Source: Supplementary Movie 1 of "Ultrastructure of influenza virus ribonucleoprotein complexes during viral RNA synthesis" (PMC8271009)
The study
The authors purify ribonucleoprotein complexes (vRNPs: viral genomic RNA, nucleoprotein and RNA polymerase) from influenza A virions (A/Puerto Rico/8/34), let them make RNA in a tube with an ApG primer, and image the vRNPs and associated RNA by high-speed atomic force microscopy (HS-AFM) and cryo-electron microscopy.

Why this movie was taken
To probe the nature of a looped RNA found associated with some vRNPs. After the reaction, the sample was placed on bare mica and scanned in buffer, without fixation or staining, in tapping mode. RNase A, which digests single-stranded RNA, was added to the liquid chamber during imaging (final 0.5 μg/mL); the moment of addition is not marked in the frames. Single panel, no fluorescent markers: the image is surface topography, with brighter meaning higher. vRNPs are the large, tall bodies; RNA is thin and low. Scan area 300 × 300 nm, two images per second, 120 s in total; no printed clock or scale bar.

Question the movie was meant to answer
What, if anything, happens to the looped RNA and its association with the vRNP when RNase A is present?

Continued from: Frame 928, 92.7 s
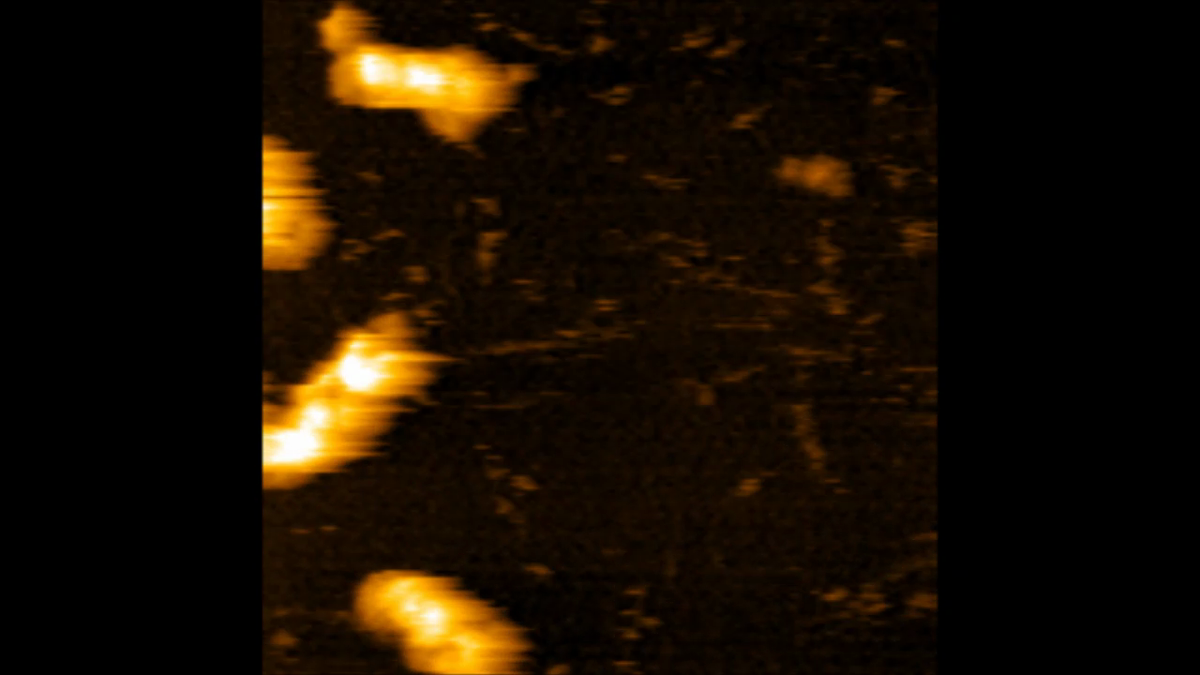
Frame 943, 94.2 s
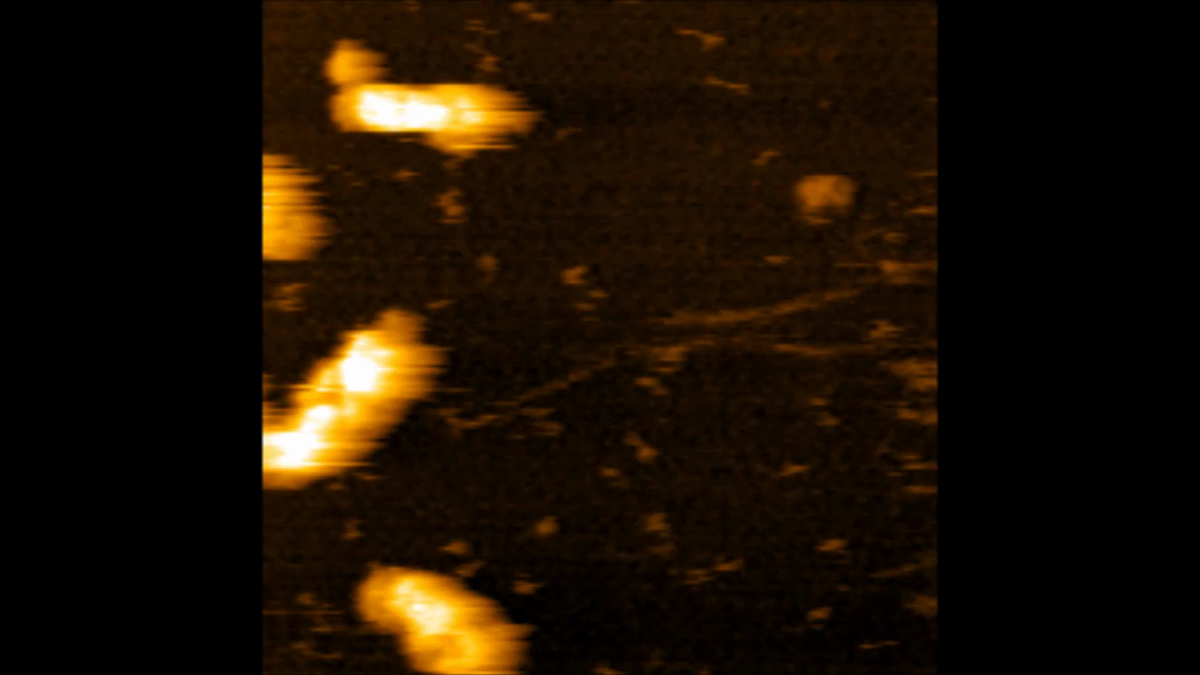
The RNA beside the central vRNP has not been destroyed: much of it settles back onto the mica as a long, forked trace, so the breakup at 92.7 s was mostly loss of adhesion or tracking, not RNase A digestion. Only faint streaks remain at 93.0 s, then two arms fan out at 93.7 s. By 94.2 s a single path starts roughly 20 nm from the rod's flank and divides into two arms that run, patchily, toward the scan edge. Fragments would be unlikely to reassemble this way. The fork could be the two strands crossing or a base-paired contact; attachment to the rod is not visible in this scan, and isolated cuts are possible.

A low body roughly 25–30 nm across persists beyond the RNA while changing outline, from two-lobed to rounded and notched. It is not the shed particle: it drifted into view at about 63 s, while that particle was still beside the central rod, and it is clearly lower. It could be a small protein assembly flexing or rotating, but its identity is open.

The vRNPs keep their bulk and knobs; the lobed rod's flattening coincides with uneven drift.

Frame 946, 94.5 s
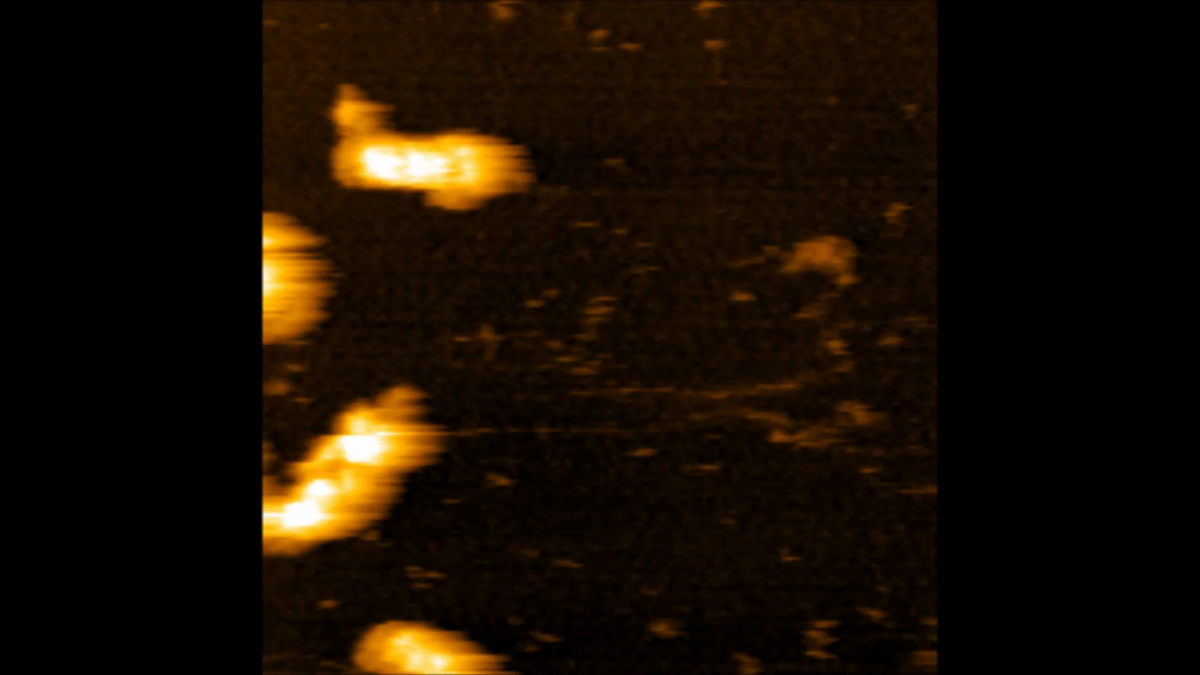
The branched RNA beside the central vRNP loses its visible path to the rod again, while parts of both distal arms survive, so RNase A still gives no secure sign of digestion. Allowing for the shared drift, the upper arm keeps roughly its place as a patchy strand about 100 nm long, and the lower arm shows only as short, clumped pieces. The shared stretch and the fork are no longer traced. A cut near the fork would do this, but so would the lifting seen repeatedly before. The straight streak from the rod's flank follows one scan line, so it is not good evidence of a tether.

The low body bends into an arch, with scraps trailing between it and the upper arm. This suits a flexible particle, perhaps holding RNA, but one scan cannot establish a link.

The vRNPs keep their bulk, and the central and lobed rods their knobs; the lower rod is clipped further by drift.

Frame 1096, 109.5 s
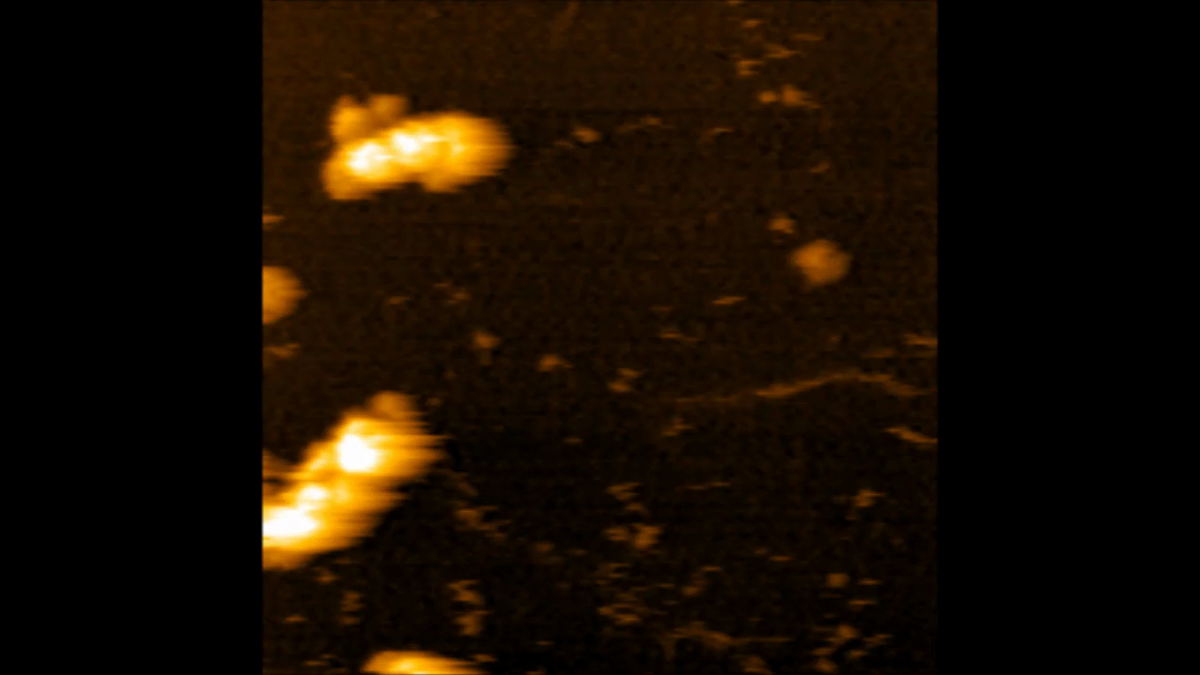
Two RNA strands by the central vRNP again move independently, and both survive. They lie side by side at 96.6 s; from 98.1 s one is traced from the rod's upper flank, bending down at 98–102 s, sagging further at 105.6 s and forming a long, shallow arc at 107.1 s, while the other keeps its gentle curve to the scan edge. They come close or touch at times, as at 102.0 s, so the earlier fork was more likely a crossing or weak contact than a fixed junction, unless a junction has since been cut. The streak dismissed at 94.5 s may have been this tether.

By 109.5 s the tethered strand shows only as scraps, a loss that has reversed before, but over 100 nm of the other strand persists. If RNase A is active, such survival favours duplex RNA, perhaps product paired with template stripped of nucleoprotein; enzyme arrival remains unconfirmed.

The low body compacts into a rounded particle by 102 s. The lobed rod's knob folds against the rod at about 96 s, then reappears as two lobes by 107–109.5 s, so its end is rearranging. The vRNP at the edge briefly shows a thin arc at 104.1 s, then mostly withdraws beyond the drift.

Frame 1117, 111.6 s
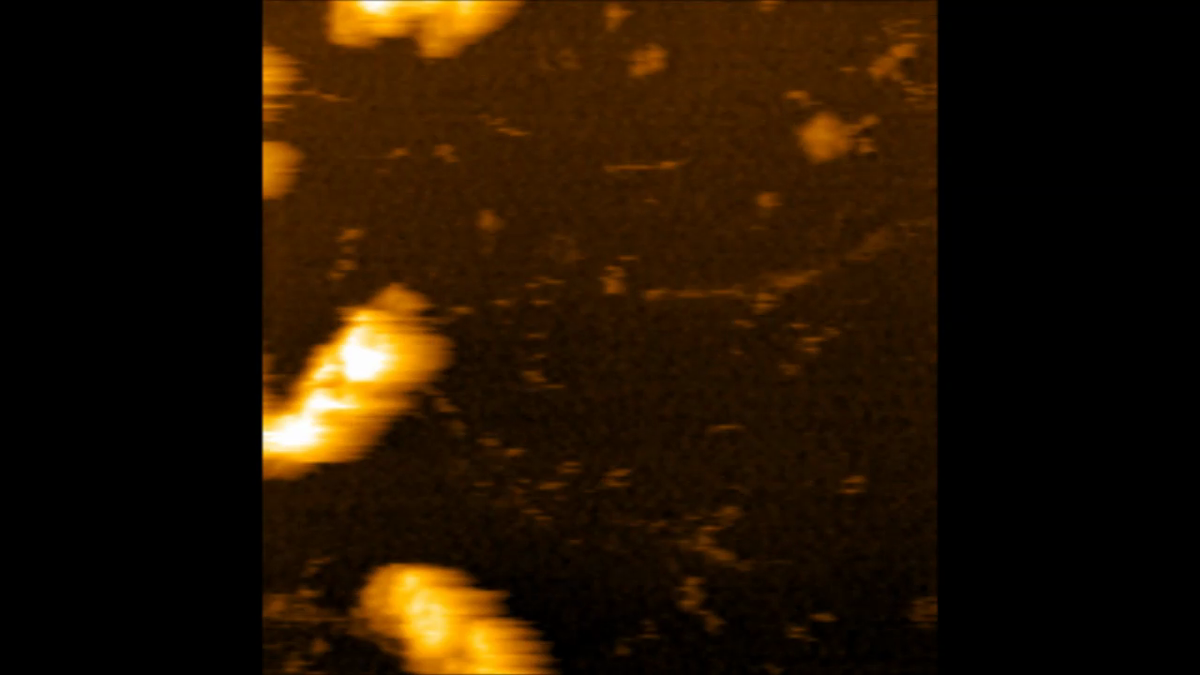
The tethered RNA on the central vRNP is still intact, so its loss at 109.5 s was again poor adhesion rather than digestion by RNase A. It returns as a downward-sagging arc at 110.2 s, hangs more steeply at 110.6 s, and by 110.9 s runs patchily but traceably for about 165 nm from the rod's flank. It thins to scraps along a similar path at 111.6 s. This swing about a common origin supports a real attachment, though whether polymerase or nucleoprotein holds it is unresolved.

The separate strand also survives, about 130 nm long at 111.6 s, with its distal part now bending upward, beyond the shared drift. Two long RNAs this late favour a protected or duplex form if RNase A is active.

The vRNPs remain compact; the lower one re-enters with drift, still a bulky, lobed rod. The lobed rod's terminal lobes merge and separate again before drift clips them. Another body appears at the scan edge, perhaps a second part of the vRNP already there.

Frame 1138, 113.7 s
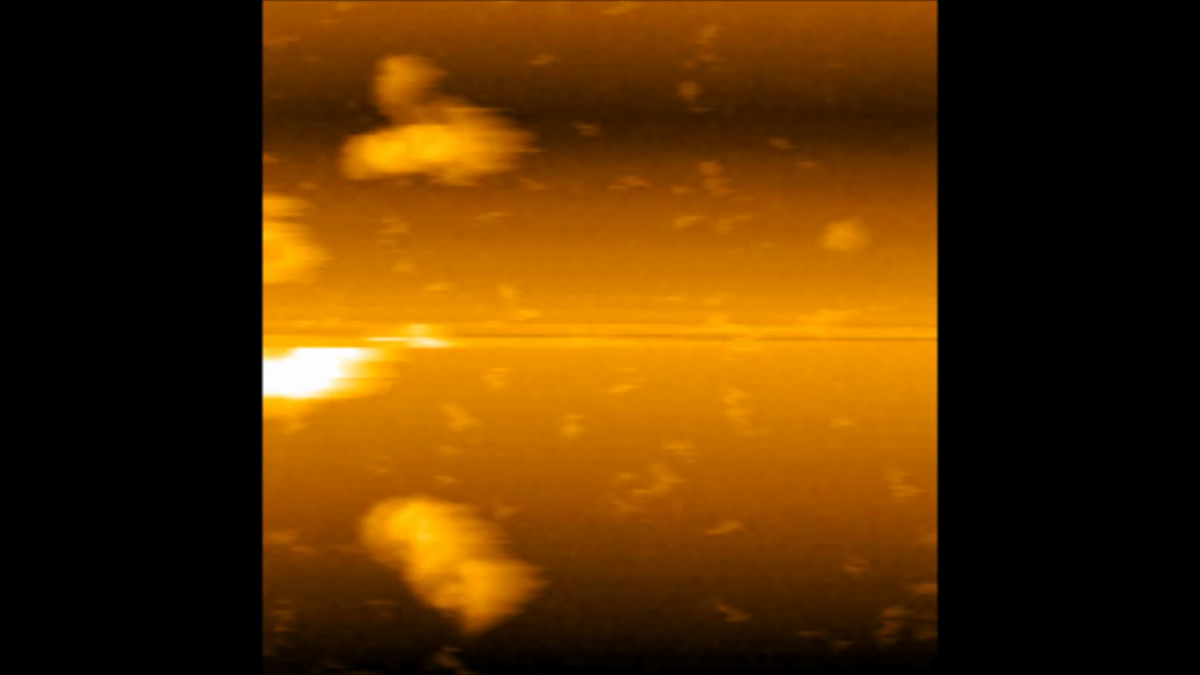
The RNA beside the central vRNP is still long at 113.0–113.4 s, so RNase A has not visibly destroyed it, and its absence at 113.7 s cannot be counted as digestion. It sags as a patchy arc at 112.3 s, almost vanishes at 112.6 s, then returns as a gently wavy strand reaching the scan edge, with a faint, near-horizontal stretch back to the rod's upper flank. Only one strand is clear, so the second may be cut, lifted or lying alongside it.

At 113.7 s the scan is disturbed. Bodies above the break are displaced by about 60 nm while the lower vRNP stays put, so the strip holding the RNA and the upper half of the central vRNP was skipped; that rod need not have broken. Adding RNase A to the chamber could jolt the fluid this way, but so could other disturbances.

The lower vRNP keeps its two-lobed shape through the jolt, and the lobed rod comes back into view still carrying its knob on a narrow neck.

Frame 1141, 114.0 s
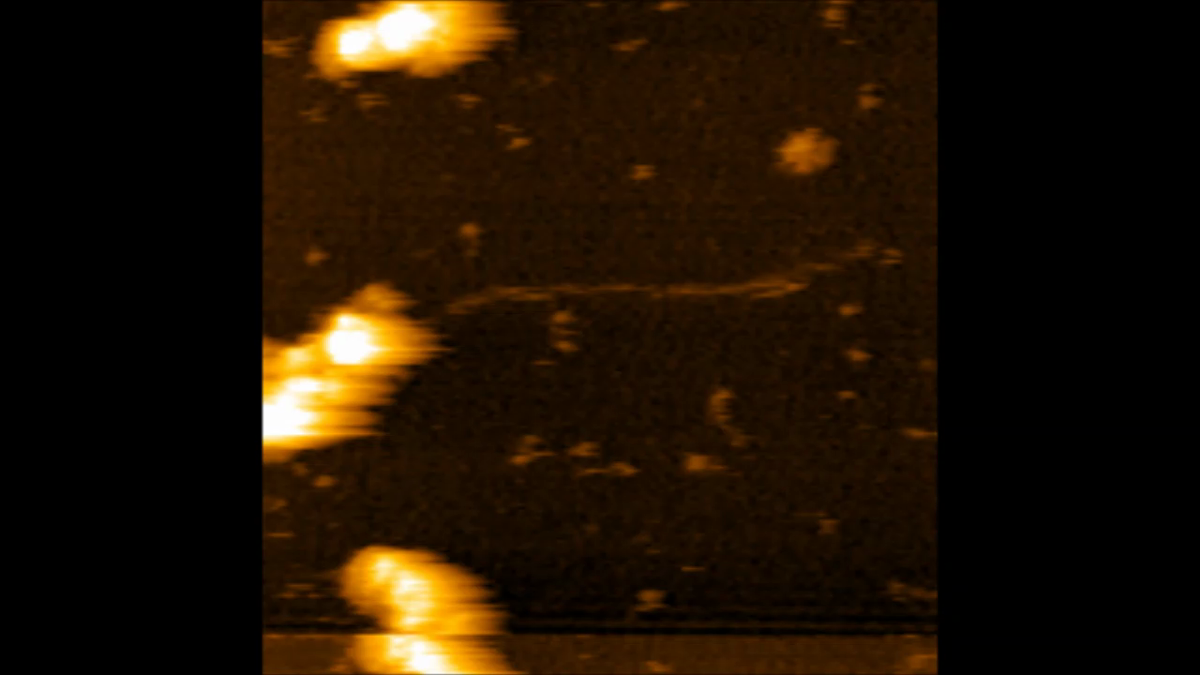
The long RNA beside the central vRNP has survived the scan disturbance and is traced more completely than in most recent frames, so its absence at 113.7 s was a skipped strip rather than digestion. It runs gently curved for about 200 nm from within roughly 20 nm of the rod's upper end to a patchy distal tip. It looks doubled over short stretches, most clearly in its distal third, so the second strand may be lying alongside, though a strand shifting between scan lines would look similar. The last gap to the rod leaves attachment likely but unproven.

The central vRNP is whole and keeps its knob, so the jolt did not break it; the step across the lower vRNP is another scan break. The rounded particle also stays adsorbed.

If this jolt was RNase A arriving, the RNA's earlier survival says nothing about resistance, which weakens my duplex argument. One intact trace so soon afterward cannot yet test it.

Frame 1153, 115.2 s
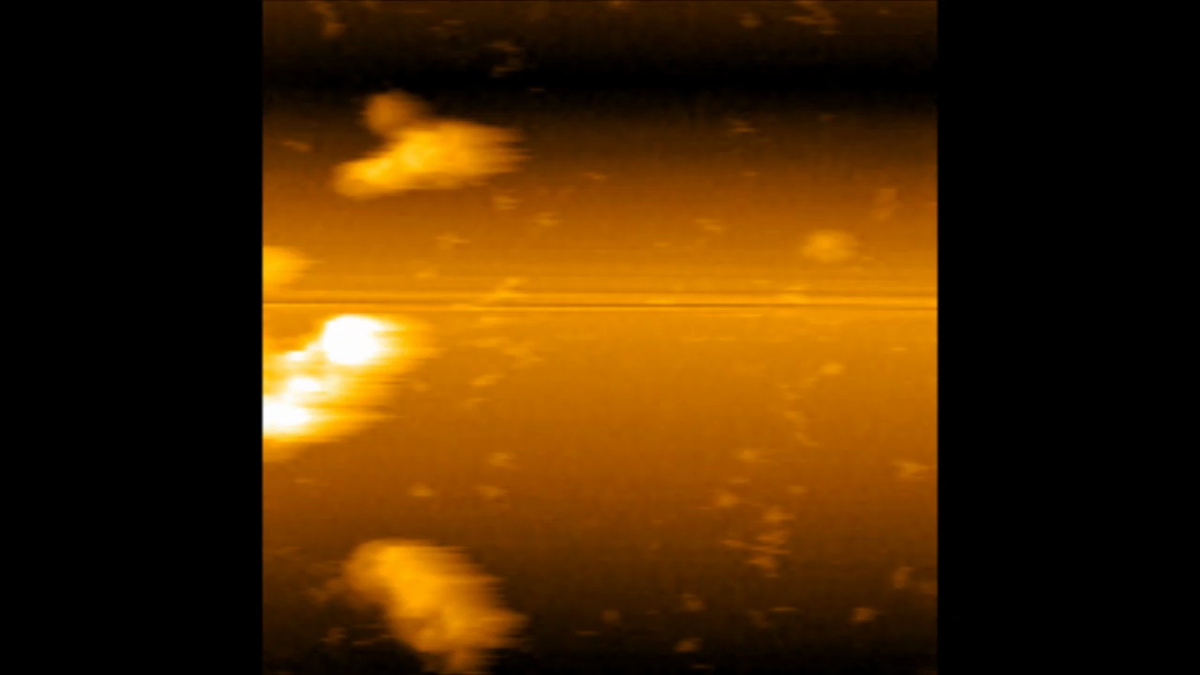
The RNA beside the central vRNP was still long and connected at 114.6 s, so the first jolt was not followed by quick digestion, and its disappearance at 115.2 s is not evidence of cutting. At 114.6 s it runs for about 190 nm, patchily from the rod's flank and more smoothly at its distal end, which makes attachment more likely.

A second, stronger disturbance then shifts the upper vRNP and rounded particle together by about 40 nm, while the central and lower vRNPs stay put. The skipped strip would have held most of the RNA and the central rod's knob. Only the rod-proximal RNA should have been scanned, and just scraps lie there, against a background raised by the disturbance.

Repeated jolts would fit liquid being added, perhaps with RNase A, but other disturbances would too. Low granules are no more numerous at 114.6 s than just before the first jolt, so they give no sign of enzyme or protein suddenly arriving. The vRNPs remain compact, and the lobed rod still has its terminal knob.

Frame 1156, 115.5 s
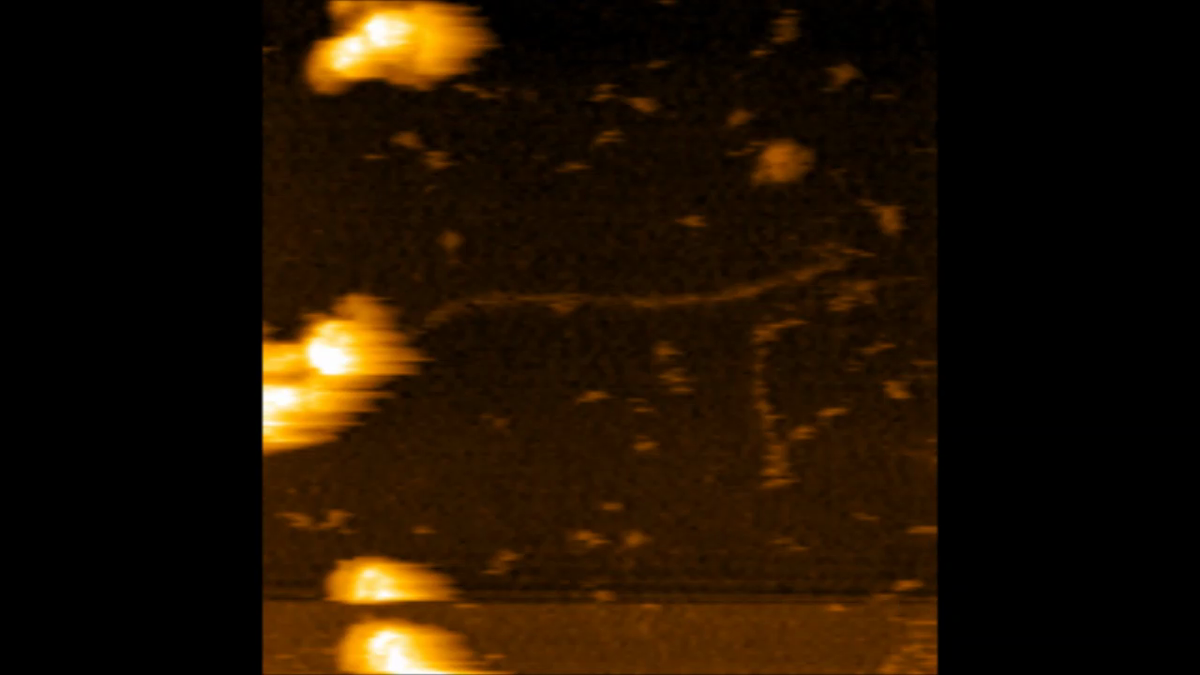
The RNA beside the central vRNP has come through the second jolt at full length, confirming that its loss at 115.2 s was a skipped strip rather than digestion. The strand runs almost unbroken for about 200 nm, and its inner end curves down to within roughly 10 nm of the rod's knobbed upper end, strengthening the case for attachment. Its long, gentle curve resembles stiff duplex more than relaxed single-stranded RNA, though adsorption or scanning could also stretch a single strand.

A separate hooked strand, about 70 nm long with a short side arm, now lies beyond it, so the second RNA need not be alongside, as I suggested. Its beaded trace could mean loose adhesion, folding or partial cutting; similar scraps were already present at 115.2 s.

The uppermost rod and rounded particle return together, so neither moved independently. A third disturbance scans the lower vRNP's end twice; it has not split. RNase A action remains unconfirmed.

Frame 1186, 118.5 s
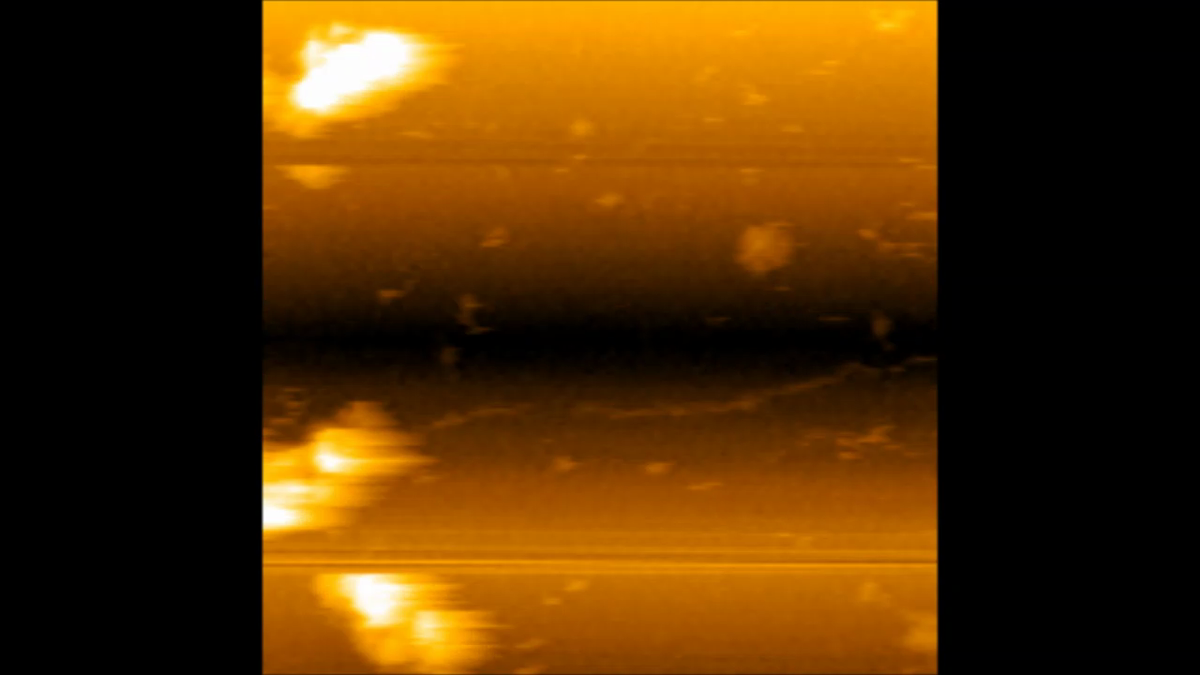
The looped RNA's remnant withstands further disturbances without visible digestion: its main strand stays about 200 nm long and is traced right to the central vRNP's flank at 117.5 s, the best evidence yet that it is held there. By 118.5 s it reaches the scan edge with one short gap, no larger than earlier reversible losses; its double trace at 117.0 s is a rescan after a jolt.

The second RNA breaks into scraps at 116.0 s, then returns at 117.5 s as a smooth arc of about 75 nm. That argues against the partial cutting I considered at 115.5 s. Its end now meets or nearly meets the main strand, so a junction or crossing is again possible. Its loss at 118.5 s is not evidence of cutting, as a sloping background hides low strands.

If RNase A is active, this survival favours duplex RNA, probably product paired with template freed from nucleoprotein; arrival only at these late jolts would make the test very brief. The vRNPs stay compact.

